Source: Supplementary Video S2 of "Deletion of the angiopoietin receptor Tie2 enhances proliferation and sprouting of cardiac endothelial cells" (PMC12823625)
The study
The authors delete the receptor tyrosine kinases Tie1, Tie2 or both from the endothelial cells of adult mice and examine heart, kidney and lung vessels. Alongside this they silence TIE1 or TIE2 in cultured human umbilical vein endothelial cells (HUVECs) with lentivirus-delivered shRNA.

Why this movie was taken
It is one of three matching time-lapses of HUVECs, cited with an endothelial monolayer wound closure assay: scramble shRNA control (Video S1), shTIE1 (this one, clone A) and shTIE2 (Video S3). It is a single panel of unlabelled cells in greyscale transmitted light that looks like phase contrast; no fluorescent marker is mentioned, so brightness reports optical contrast and not a molecule. The frame interval, total duration and scale are not given in the available text, and no readable clock or scale bar is seen in the frames supplied. How and when the cell-free area was made is also not stated there.

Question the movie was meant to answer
What shape do HUVECs treated with shTIE1 have, and how do they move over time, for comparison with the other two conditions?

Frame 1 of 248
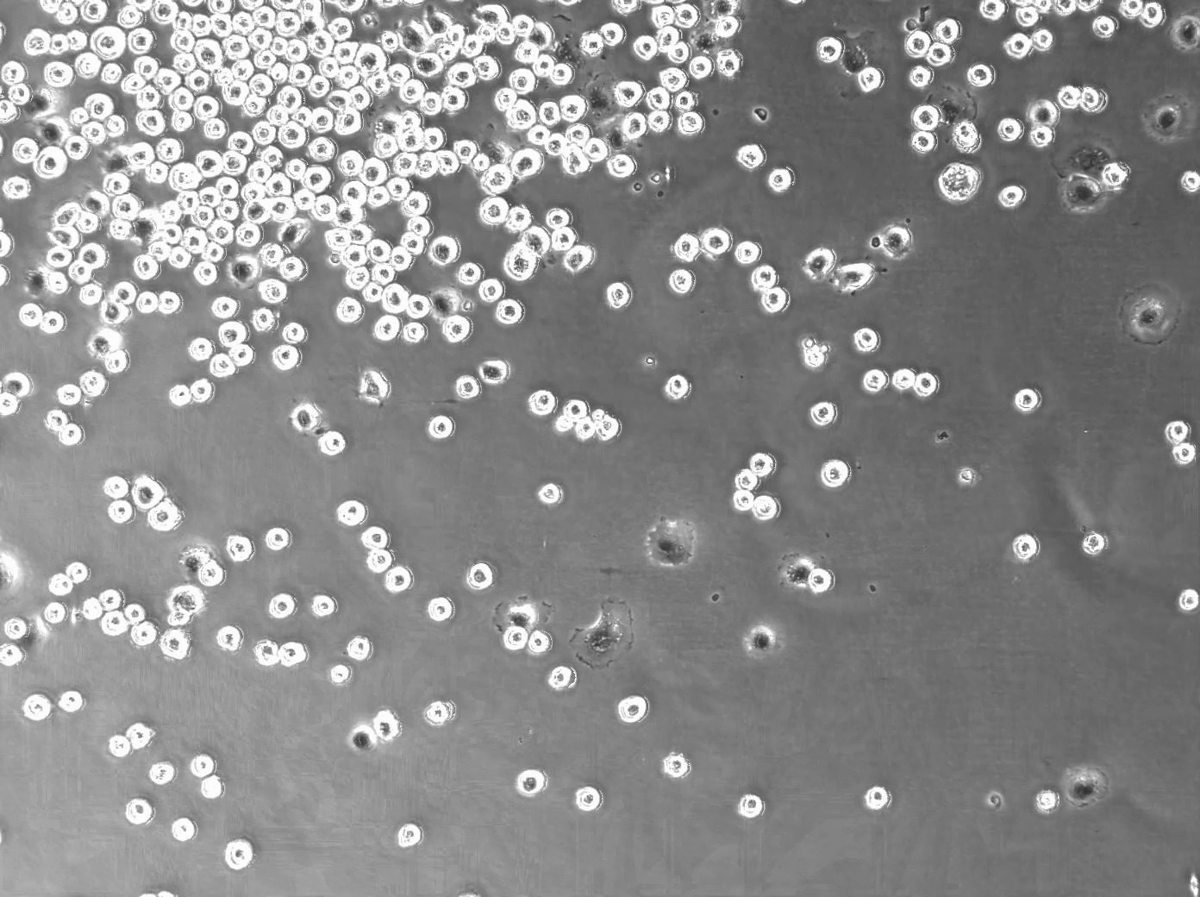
These are human umbilical vein endothelial cells, which normally attach through integrins, flatten by actin-driven spreading and join through VE-cadherin junctions into a single-layered sheet. Tie2 is the angiopoietin receptor, and in other work it supports survival and junction stability through PI3K-Akt. Tie1 binds no angiopoietin strongly and mainly modulates Tie2, with which it forms complexes. Silencing TIE1 therefore asks how cell shape, movement and contact change when that partner is reduced. The cells are unlabelled, so knockdown cannot be seen here, and any effect needs the scramble and shTIE2 movies for comparison.

At this moment there is no endothelial sheet and no clean wound edge. Most cells are still spheres, tall enough to shine under phase contrast, crowded in one dense patch that thins to scattered singles, pairs and short chains. Touching spheres need not have formed junctions. A few cells in the sparse region have already flattened into dark discs with a thin, ruffled margin, so the surface supports spreading. The likeliest reading is that suspended cells were plated recently and settled unevenly, leaving open surface to occupy. Detachment or death could also round cells; whether the spheres flatten next will separate these possibilities.

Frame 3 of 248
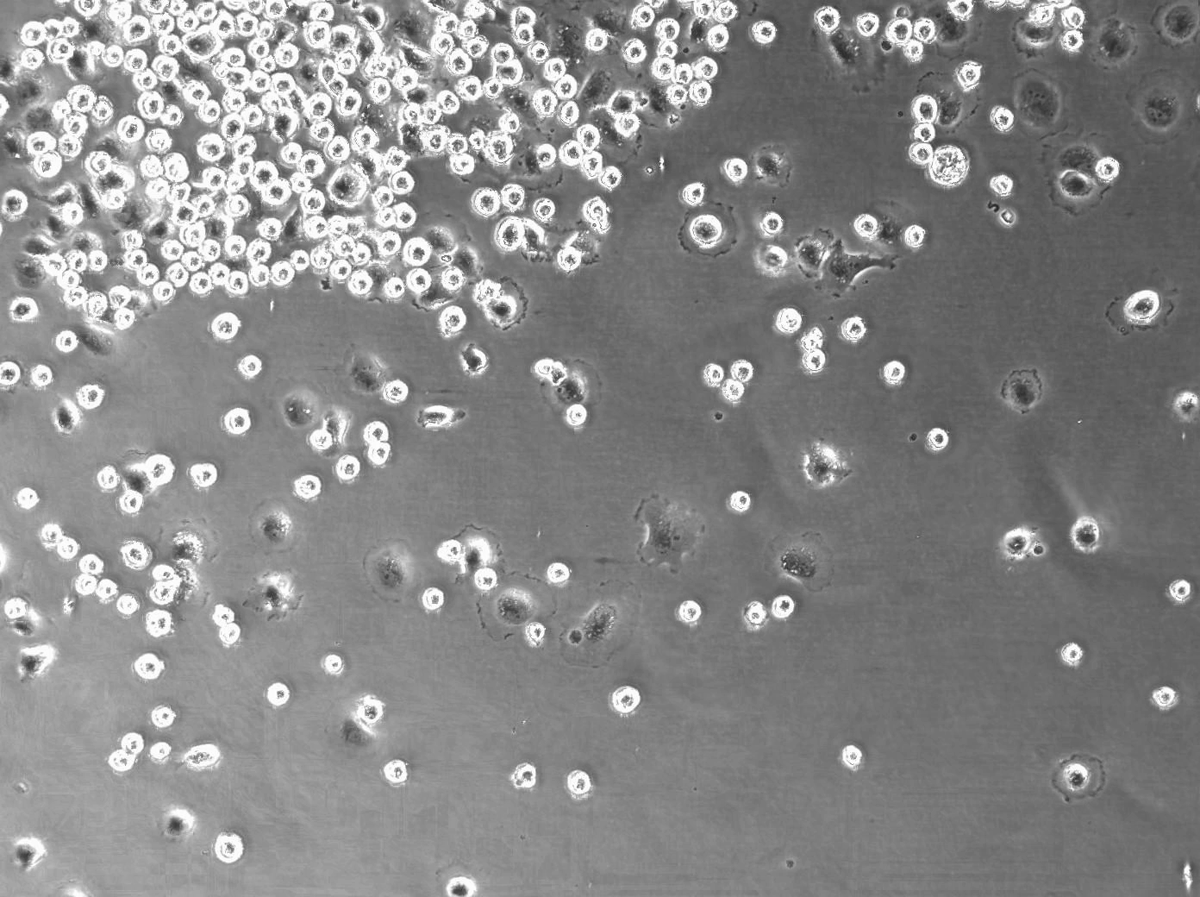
The cells are moving from settling to firm attachment, which supports recent plating over mass detachment or death. Many more now have a low, dark body inside a thin, ragged skirt, both in the open area and among the spheres of the dense patch. Several still have a tall, bright centre inside that skirt, so the margin advances before the cell body sinks. This is probably integrin engagement driving Rac- and Arp2/3-dependent actin growth around the edge, since most skirts extend on several sides; only a few cells are elongated or pointed.

Cells already flat at the start have stayed nearly in place, while many spheres have shifted and several of their chains and clusters have broken up or regrouped. Those spheres were therefore weakly held, to the surface and to each other, and were probably carried by fluid rather than crawling. Many remain round, so spreading is unsynchronised. Without the control movie, this pace cannot be tied to TIE1 loss.

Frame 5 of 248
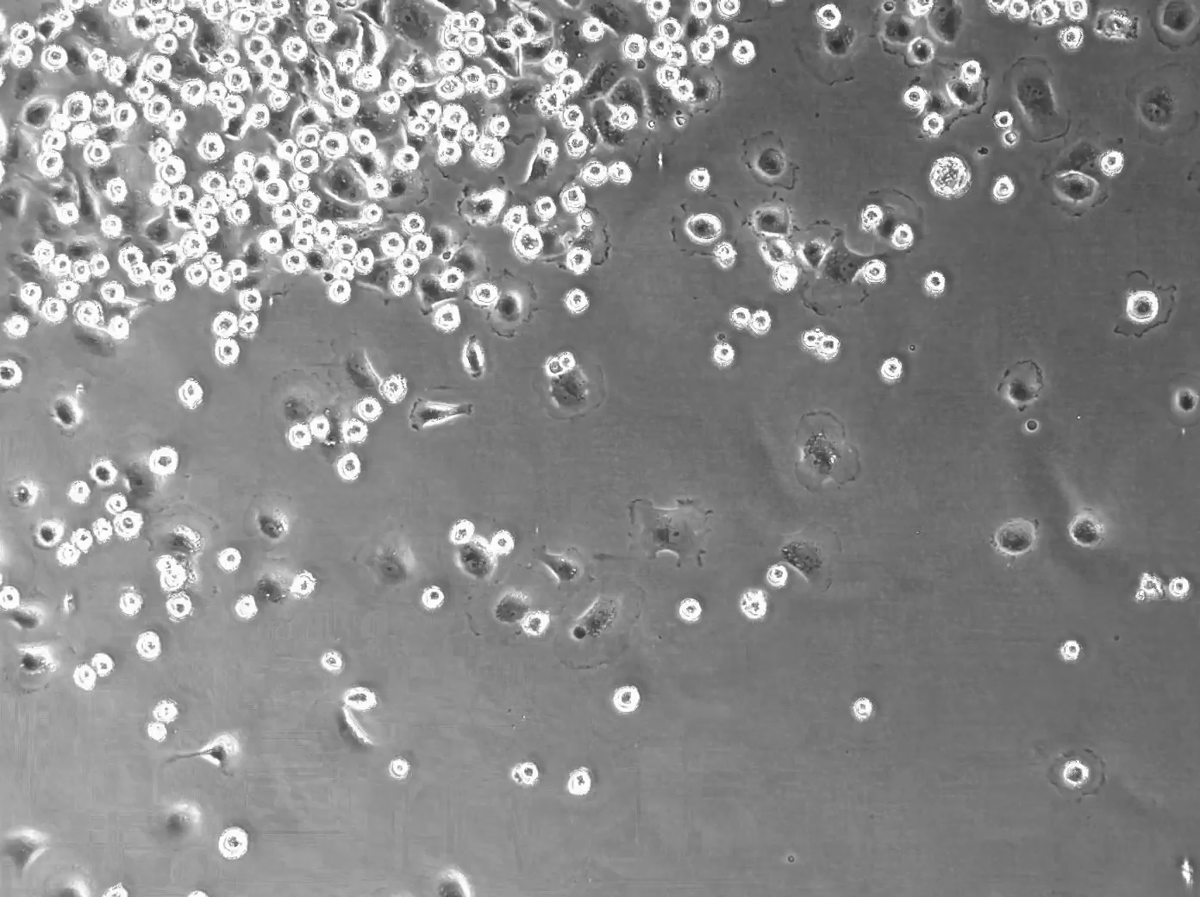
Some attached cells are now breaking their symmetry, going from all-round spreading to a front and a rear. One low cell near the open area's centre has drawn in its sides between corner-like points, as expected when actomyosin pulls against a few firm adhesions. Others have become wedges or spindles, and a cell in the sparsest region has grown a long thin process. Polarity is not yet fixed, though: a spiky cell below the upper group has instead opened a broad, ragged sheet. Their bodies have barely moved, so this is mainly reshaping, not yet migration.

Spreading also continues, with several tall-centred cells sinking into dark discs. In the dense patch, more flat, elongated cells show between the spheres, some of which probably rest on top of them. Such spheres would lack free substrate, which could delay their attachment. Many spheres still shift and regroup, so they remain loosely held. Touching flat cells may be starting junctions, but phase contrast cannot show VE-cadherin.

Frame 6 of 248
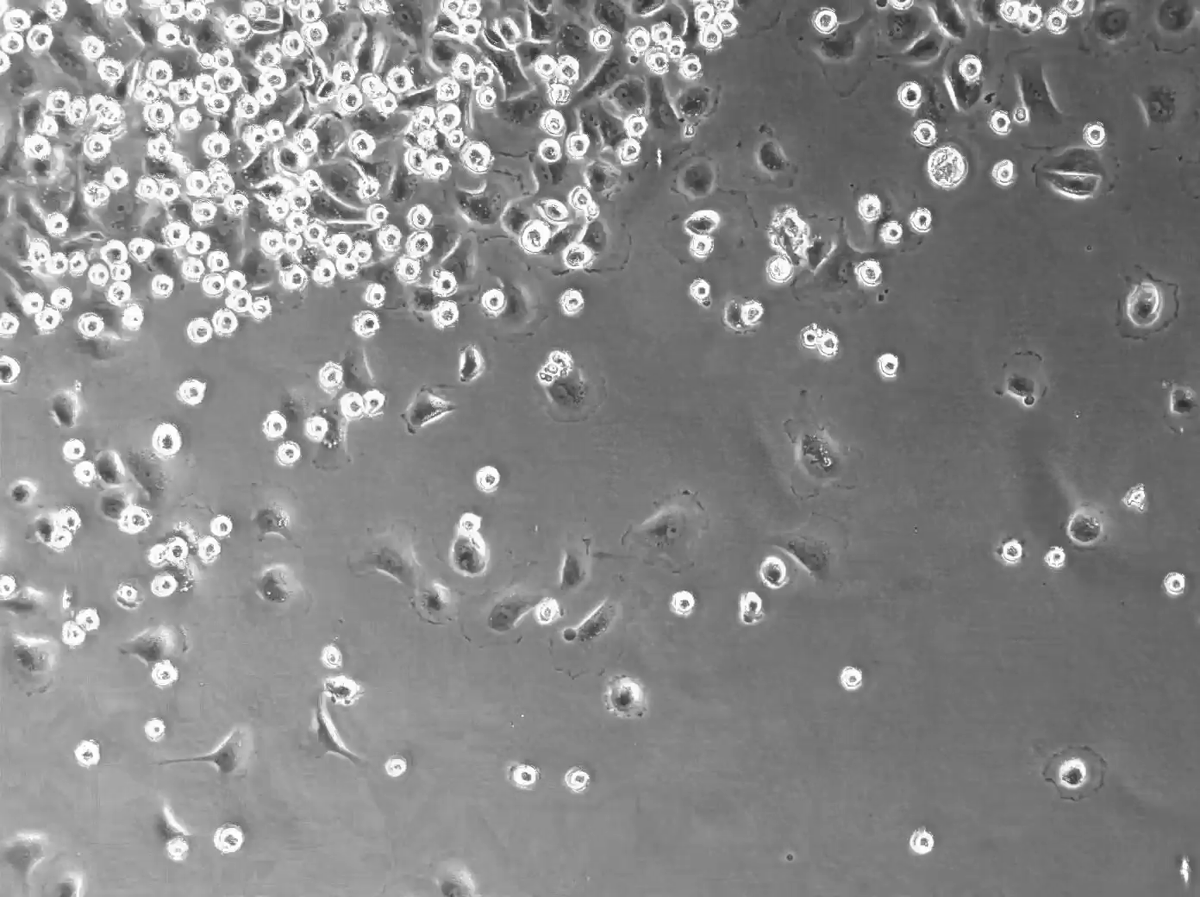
Polarity is now taking hold in many of the attached cells. The cornered cell near the open area's centre has resolved into a fan, with a broad ragged margin on one side and a narrow tail on the other. A neighbouring disc has likewise become a wedge with a drawn-out end. Probably Rac-driven protrusion is being confined to one side while RhoA-dependent contraction draws in the rest. The long-process cell has kept its process while its body flattened, so polarity can precede full spreading. Bodies have shifted little, so directed crawling is still not established.

In the dense patch, more flat cells with curved, sharp borders show between the spheres, a layer assembling beneath them. Some spheres still drift, and a few resting on or beside flat cells have become rough and clumped, perhaps blebbing and dying. Failure to attach may therefore reflect poor viability as well as lack of space. Whether TIE1 loss contributes cannot be judged here.

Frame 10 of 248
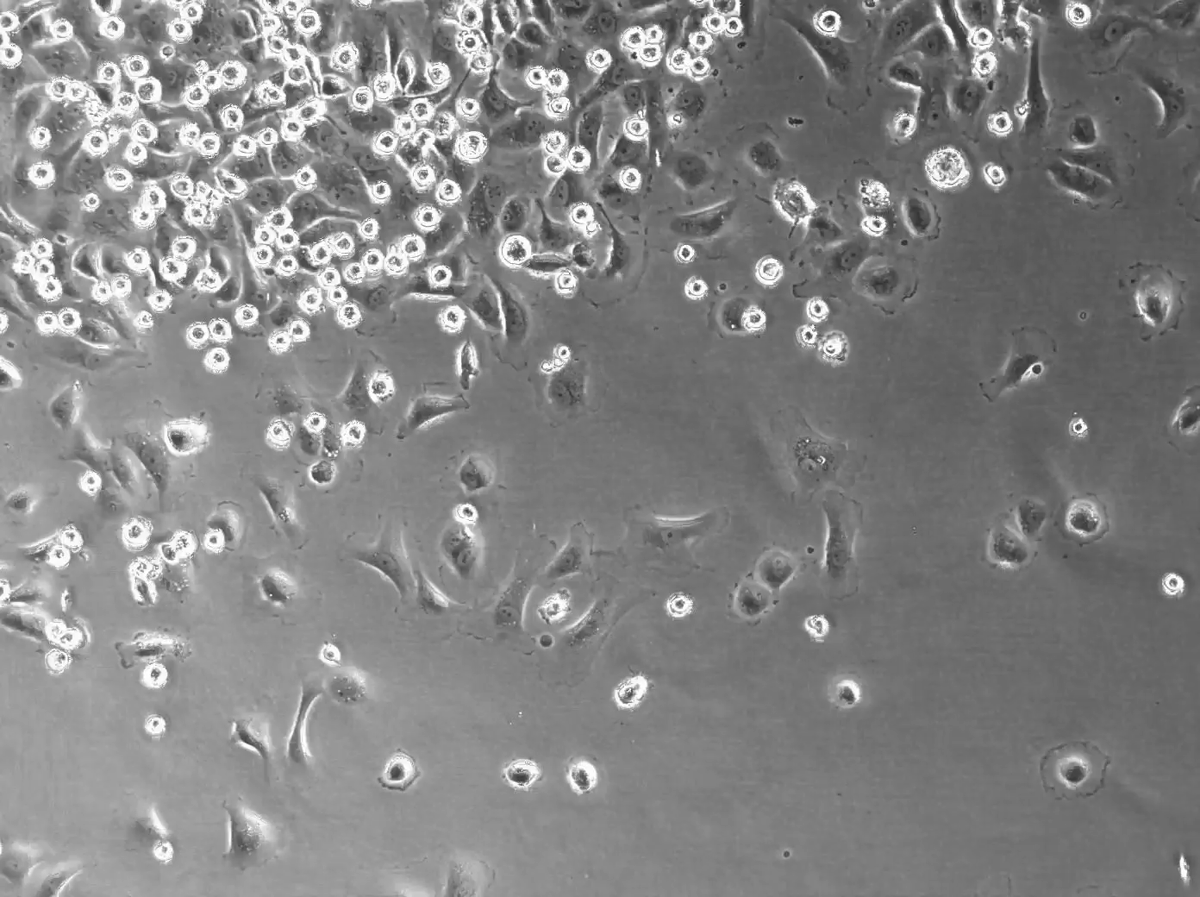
A second wave of cells is attaching, so many of the remaining spheres were late rather than dead. In the open area several single or paired spheres have sunk into dark discs, and one near the lower left has become a broad, cornered cell. The dense patch also shows more flat cells between fewer spheres. A rough, bright cell above the curved spindle has flattened too, so roughness alone does not mark a dying cell, as I suggested earlier.

Among earlier arrivals, polarity is being revised rather than locked in. The long-process cell has lost its process and points another way, while the central fan has become a wide, shallow crescent. One disc flattened, then became bright and compact again. Protrusion and actomyosin contraction are probably still competing around weak, young adhesions. Most attached bodies remain close to where they settled, so sustained migration is still not shown.

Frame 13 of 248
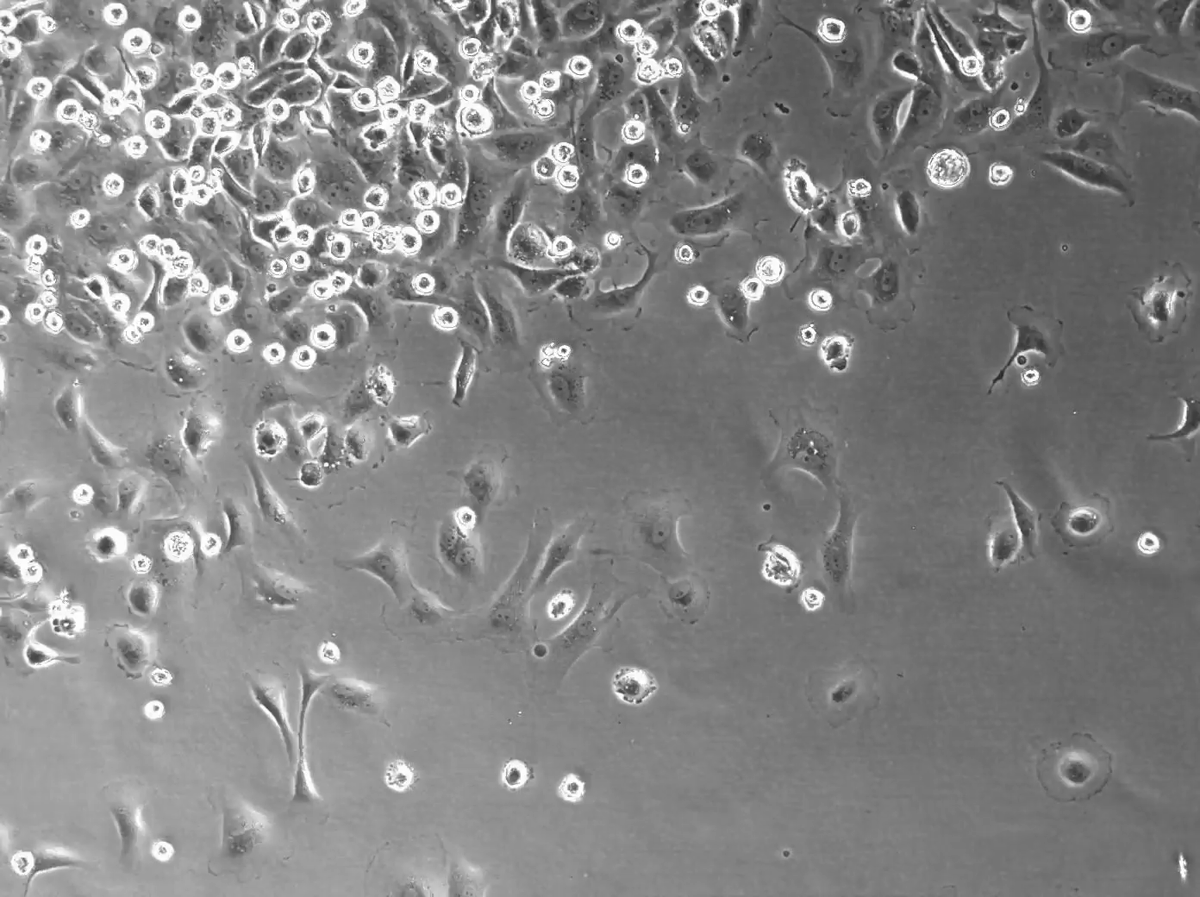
Attachment keeps advancing, but in the open area it proves reversible. A lone sphere beside the central fan sinks into a disc within one frame, and more spheres flatten along the dense patch's lower edge, where a late arrival goes from radial spreading to a lopsided shape. Meanwhile the three tall-centred cells in the lower open area lose their skirts and round up. The curved spindle below the patch becomes a rough ball only briefly, then flattens again as an apparently single cell. Such cycles probably reflect cortical contraction overpowering immature adhesions; mitotic rounding is possible, though no daughter pair is clear and this ball respreads very quickly. A round shape therefore no longer identifies only cells that have never spread.

Well-attached cells are lengthening: one of the lower spindles extends a tail to its neighbour's end, and central neighbours narrow and align. A touching pair of discs beside them draws together into one rough, bright mass, so contact does not guarantee stable attachment. Sustained migration remains unclear.

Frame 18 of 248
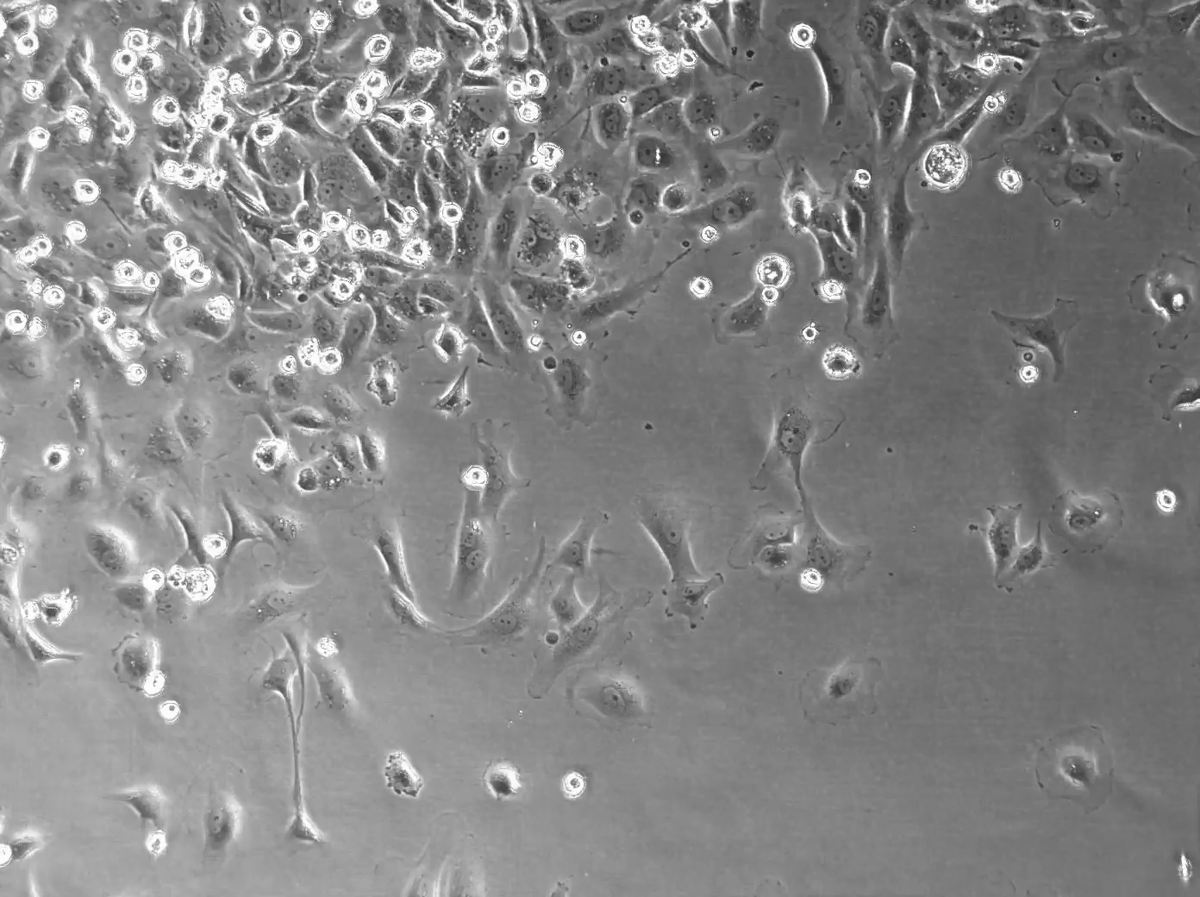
The attached cells are now stretching lengthwise and linking into strands, more than they are travelling. The central fan has narrowed and pulled out a thin tail that meets the cell below, which has broadened at its far side. The lower spindles have drawn together into one long, taut strand whose foot has moved outward, and the cells under the upper group now form a slender column reaching into open space. Probably protrusion at one end, with the other end still anchored, lets actomyosin tension lengthen them; whether the contacts are VE-cadherin junctions cannot be seen.

Rounding keeps reversing. The rough ball below the central cells flattens into a disc. The rough mass beside the fan's partner settles into a low patch with two bodies; since two separate discs had drawn together to make it, this is most simply the same pair respreading, not a division.

In the dense patch fewer spheres cover longer, closely packed flat cells, but its border has hardly advanced. Isolated discs at the far side remain radial, so contact may favour elongation.

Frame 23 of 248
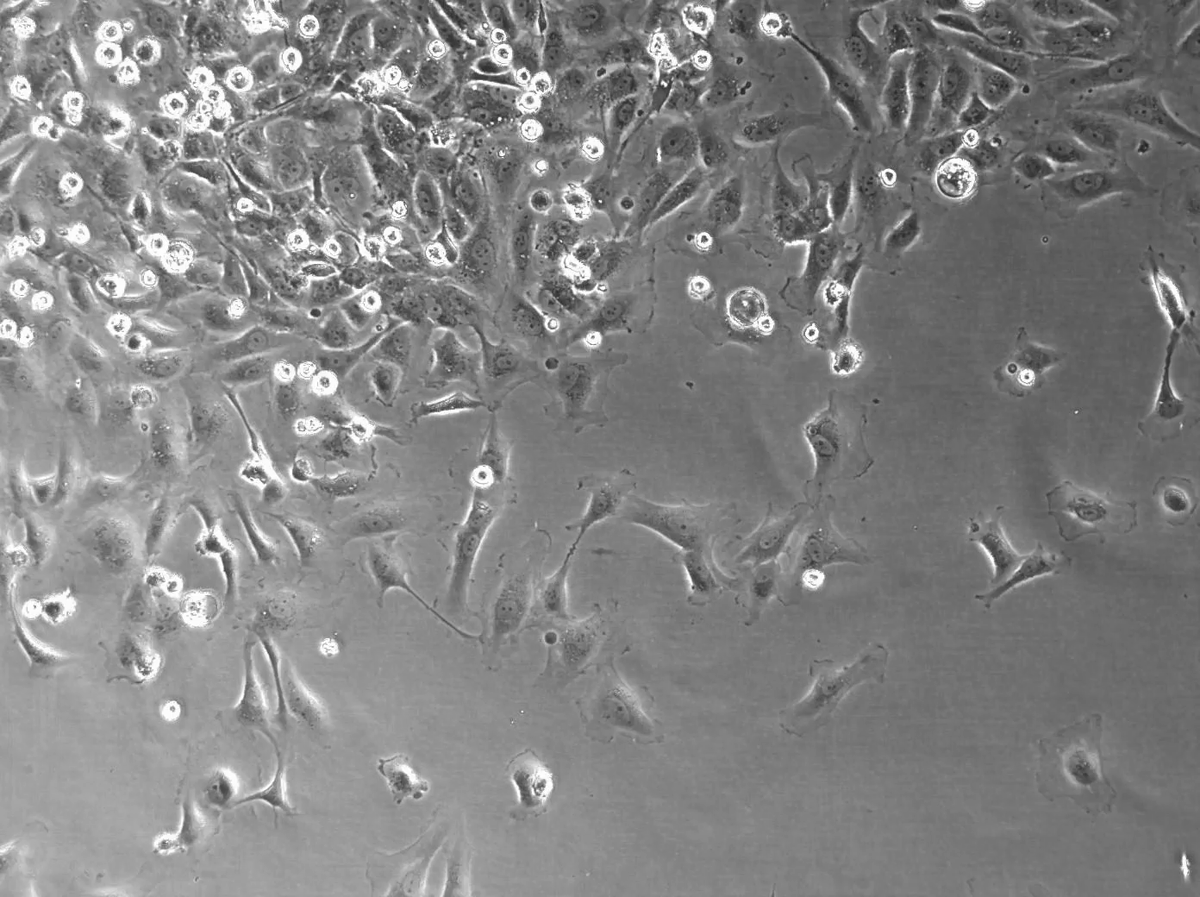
The loose cells are remodelling their strands as fast as they build them, so these links are temporary. The column beneath the upper group comes apart: part of it draws up or joins the dense patch's side, and its tip is left rough and bright. The long lower strand shortens, its foot pulled back toward its bodies, and the central fan loses its thin tail and spreads broadly again. Probably actomyosin tension is outlasting young adhesions, which slip or release. New links form meanwhile: two cells at the far side stretch into a dumbbell, and central neighbours join end to end.

My suggestion that contact favours elongation is weakened, because an isolated disc below the central cells has become a spindle without touching a neighbour, and others are turning angular.

In the dense patch, flat cells pack more continuously under fewer spheres and narrow the gap to the upper group, mostly by local spreading rather than by advance into open space.

